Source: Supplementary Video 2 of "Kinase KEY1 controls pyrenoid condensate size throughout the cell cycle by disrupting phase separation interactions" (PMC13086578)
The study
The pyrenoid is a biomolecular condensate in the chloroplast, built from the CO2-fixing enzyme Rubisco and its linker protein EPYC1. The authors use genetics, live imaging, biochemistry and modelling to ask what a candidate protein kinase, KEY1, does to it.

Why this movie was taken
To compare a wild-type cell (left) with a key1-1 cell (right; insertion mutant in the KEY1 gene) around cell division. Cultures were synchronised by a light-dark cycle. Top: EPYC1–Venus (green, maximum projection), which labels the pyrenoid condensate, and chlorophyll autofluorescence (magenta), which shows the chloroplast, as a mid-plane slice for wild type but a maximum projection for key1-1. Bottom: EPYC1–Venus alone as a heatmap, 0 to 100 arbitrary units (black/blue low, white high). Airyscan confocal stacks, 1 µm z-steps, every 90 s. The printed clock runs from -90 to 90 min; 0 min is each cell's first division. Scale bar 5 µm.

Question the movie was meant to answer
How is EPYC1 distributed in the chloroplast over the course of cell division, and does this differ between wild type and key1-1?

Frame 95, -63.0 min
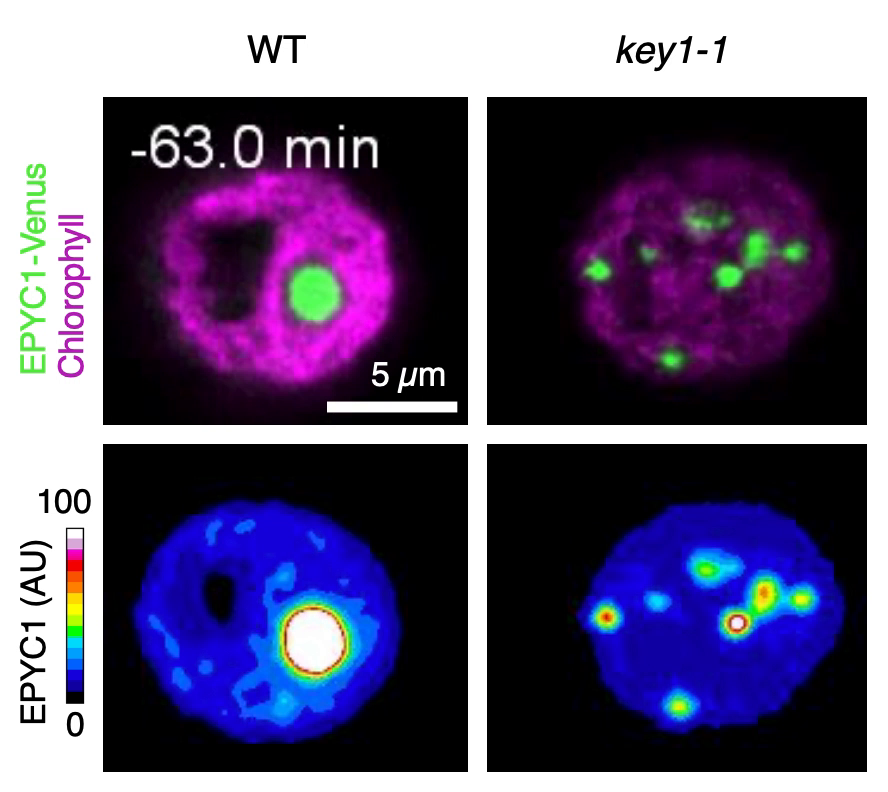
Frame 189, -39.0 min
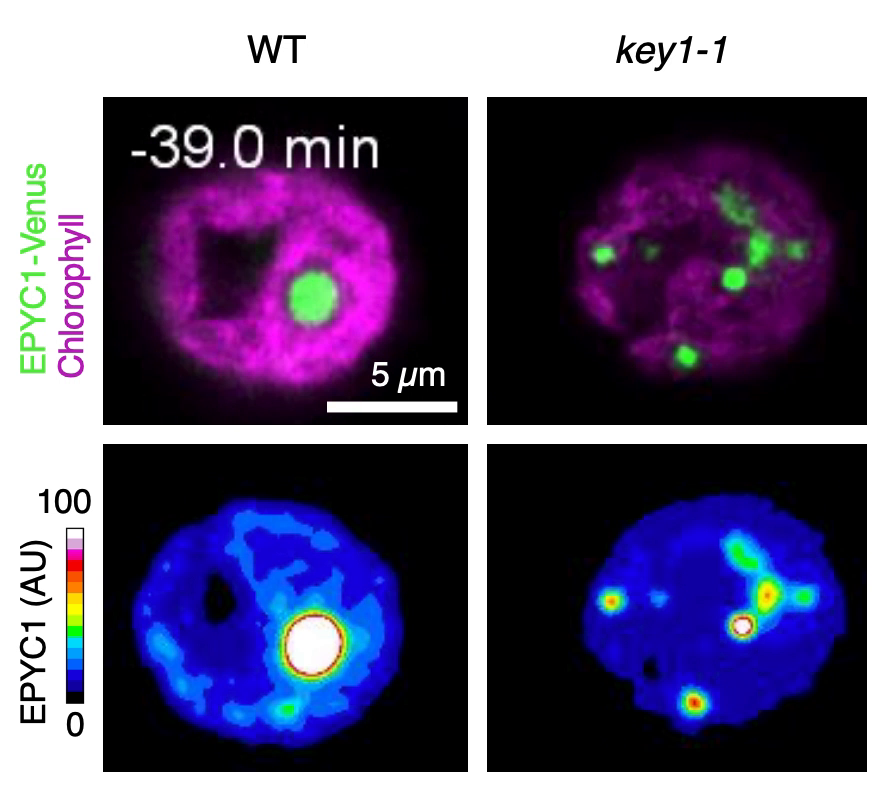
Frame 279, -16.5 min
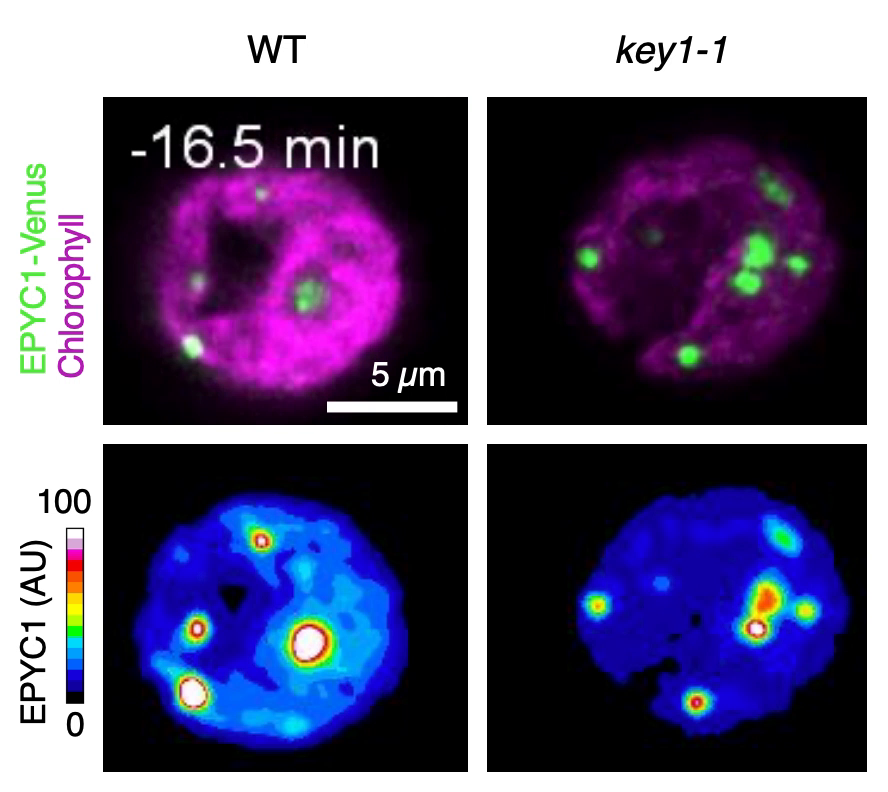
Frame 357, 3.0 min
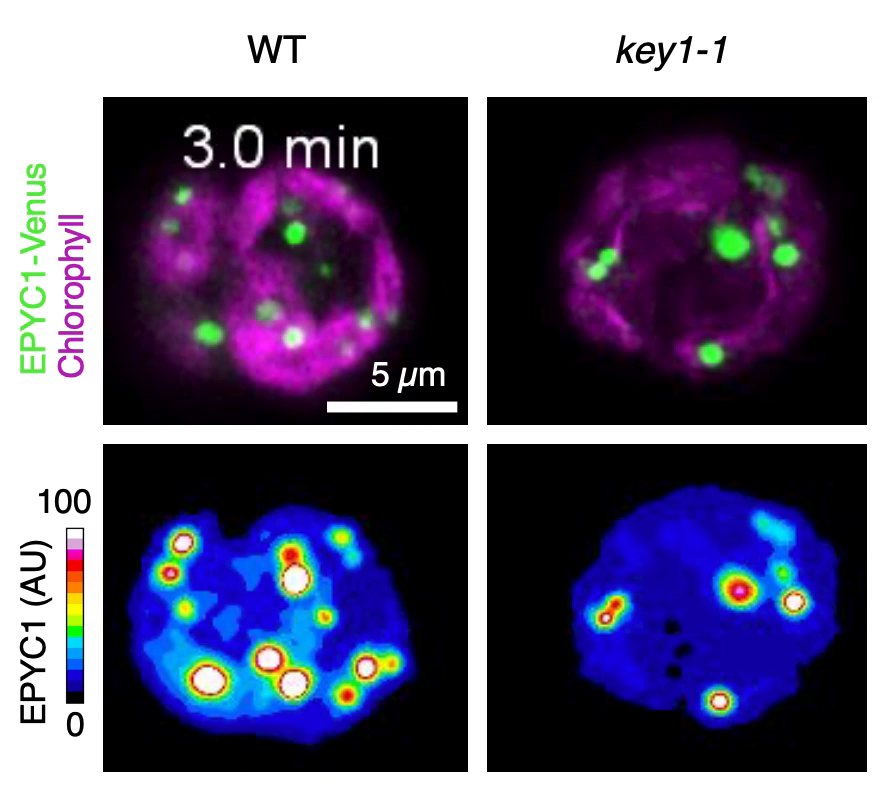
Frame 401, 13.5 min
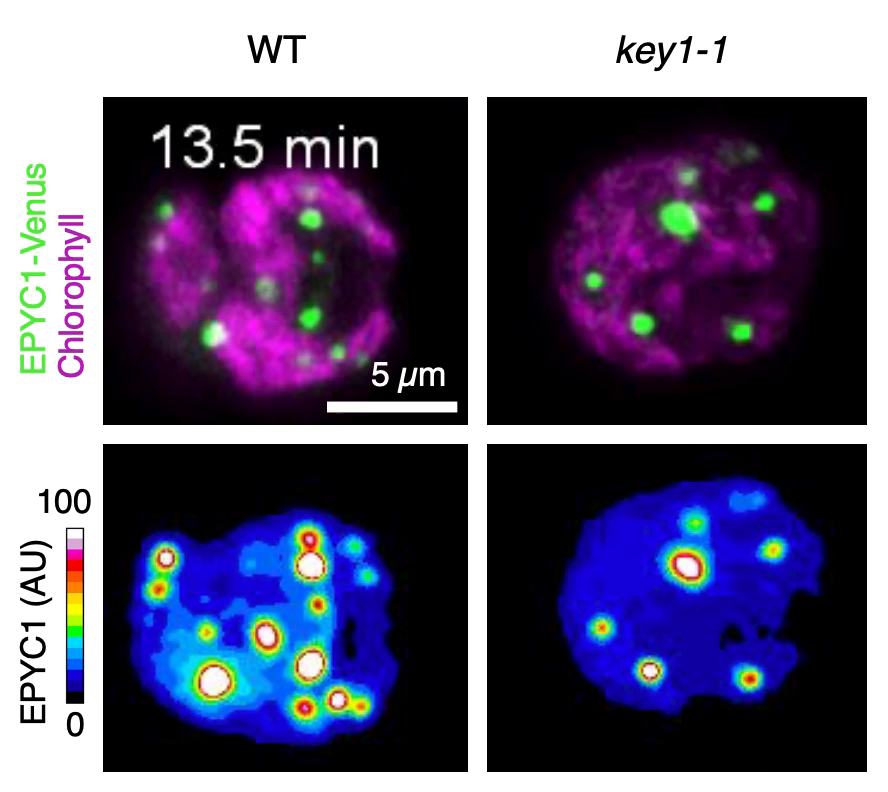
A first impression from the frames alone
Distant EPYC1 foci form before the mother pyrenoid dissolves and outlast it. Seen: from about -36 min, foci appear one after another on the far side of the chloroplast while the mother is still saturated. They stay bright at -21 and -16.5 min as the mother shrinks, and at least the lower one is still bright at -10.5 min when the mother is reduced to fragments. Established: in a shared stroma at equilibrium, ripening favours the large drop, and a uniform rise in EPYC1 solubility should remove small drops first. Inference: dissolution acts mainly on the mother, for example because kinase activity is concentrated in or near it, and EPYC1 leaving it reaches distant stroma in a form that can condense again. Such a local-kinase, distant-phosphatase arrangement would move matrix into both future lobes before cleavage.

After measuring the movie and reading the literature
New droplets appear before the old one dissolves
In one dividing algal cell, three small droplets of carbon-fixing material appeared far from the main droplet while that was still shrinking; the source paper already reports this event from this movie and proposes that a kinase controls droplet size.

The limits come first. The event is clear in one of three wild-type division movies; Video 4 shows the opposite order, with full dissolution before any foci, and Video 3 is too sparse to tell. No mechanism can be tested from these files.

What is seen is sound. The pyrenoid is one large droplet of Rubisco and its linker EPYC1. In this wild-type cell there is one object up to -37.5 min, two at -36 and four at -24; the key1-1 cell, counted the same way, stays at three to six. At the site of the first focus the signal is flat for 18 minutes, then rises fourfold in one step and keeps growing. The chlorophyll pattern does not jump at that time and the cell hardly turns until after -15 min, so a spot moving into view is unlikely, though coarse z-steps leave some doubt. Three of three foci form before the mother is gone; only one clearly outlasts it. The mother had already started to shrink: it keeps 58-82% of its early area at -36, depending on threshold.

The first reader inferred a kinase acting mainly on the mother. That is not shown. The authors propose that kinase and phosphatase together set a preferred droplet size: the mother shrinks, released EPYC1 becomes sticky again in the stroma, and new droplets form at a distance. Their simulation makes a distant drop with kinase rates equal everywhere, and tagged KEY1 is found in several puncta at hour 12. I give this about 70%. Several measurements fit it poorly. The simulated second drop comes later (mother at 21-31%), and the two drops then equalise and vanish together, while the real foci are unequal and one persists. I measured no rise in stromal signal before the first focus (coarse). The model has no nucleation, which may explain the timing; the persistence leaves some room for uneven kinase activity.

None of this makes the observation new. The source paper says it in words, citing this movie, shows the cell at -12 min in Fig. 2b and builds part of its modelling on it. A 2023 review, citing 2017 work, already described transient puncta during dispersal. What remains is a timing and persistence difference between one cell and one simulation, which unsaturated stacks from several cells would be needed to establish.

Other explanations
1. Kinase acting mainly on the mother (first reader), about 10%. For: one focus outlasts the mother, which the uniform-rate simulation does not reproduce; KEY1 sits in the pyrenoid. Against: KEY1-Venus is also in several puncta at hour 12, though those cells are not matched to this stage; uniform rates suffice for distant drops in the authors' model. Theory that needs enzyme enrichment puts it in all droplets.
2. Newly made EPYC1 condensing in the lobes, about 10%. For: foci begin with no measured stromal rise; source untested. Against: coincides with mother shrinkage.
3. Older foci entering the sampled volume or coming into focus, about 5%. For: abrupt onset, 1 um steps. Against: one object for the previous 50 min, growth over several pictures, no chlorophyll jump.
4. Fragments shed by the mother or other causes, about 5%. For: a bud on the mother from -36 to about -25.5. Against: bud stays attached; foci arise in place on the far side.

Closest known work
Nearest: PMC13086578 (source, opened): same cell, same observation, active size control proposed. Left as new: only separate timing and sizes of mother and foci, in one cell.
PMC12632510 (preprint, passages opened): same sentence.
PMC10473226 (review, passages opened): small matrix puncta often appear transiently in the stroma during dispersal, about 20 min before pyrenoid division, citing Freeman Rosenzweig 2017; mechanism then unknown.
PMC8241490 (theory, passages opened): driven reactions with enzyme enriched in droplets allow several equal droplets; not algae.
PMC13643503 (abstract only): reverse ripening in transcriptional condensates. The 2017 primary paper was not found by search and not opened.

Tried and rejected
Mass balance between mother and foci: not possible, mother saturated and overlay display-scaled. Rotation or drift bringing old spots into view: not supported. Budding as the source of the foci: not supported. A single '78%' figure for the mother was replaced by a range after a threshold test (its first attempt, a check, failed on a code error). Area scale in a check used the wrong bar row and is not used. In a check the fixed-window signal of the lower focus falls after -22.5 because the focus moves out of the window; not read as fading. Rubisco-mCherry dots in the first picture only of Video 4 lack EPYC1 and are gone in the next; not counted.

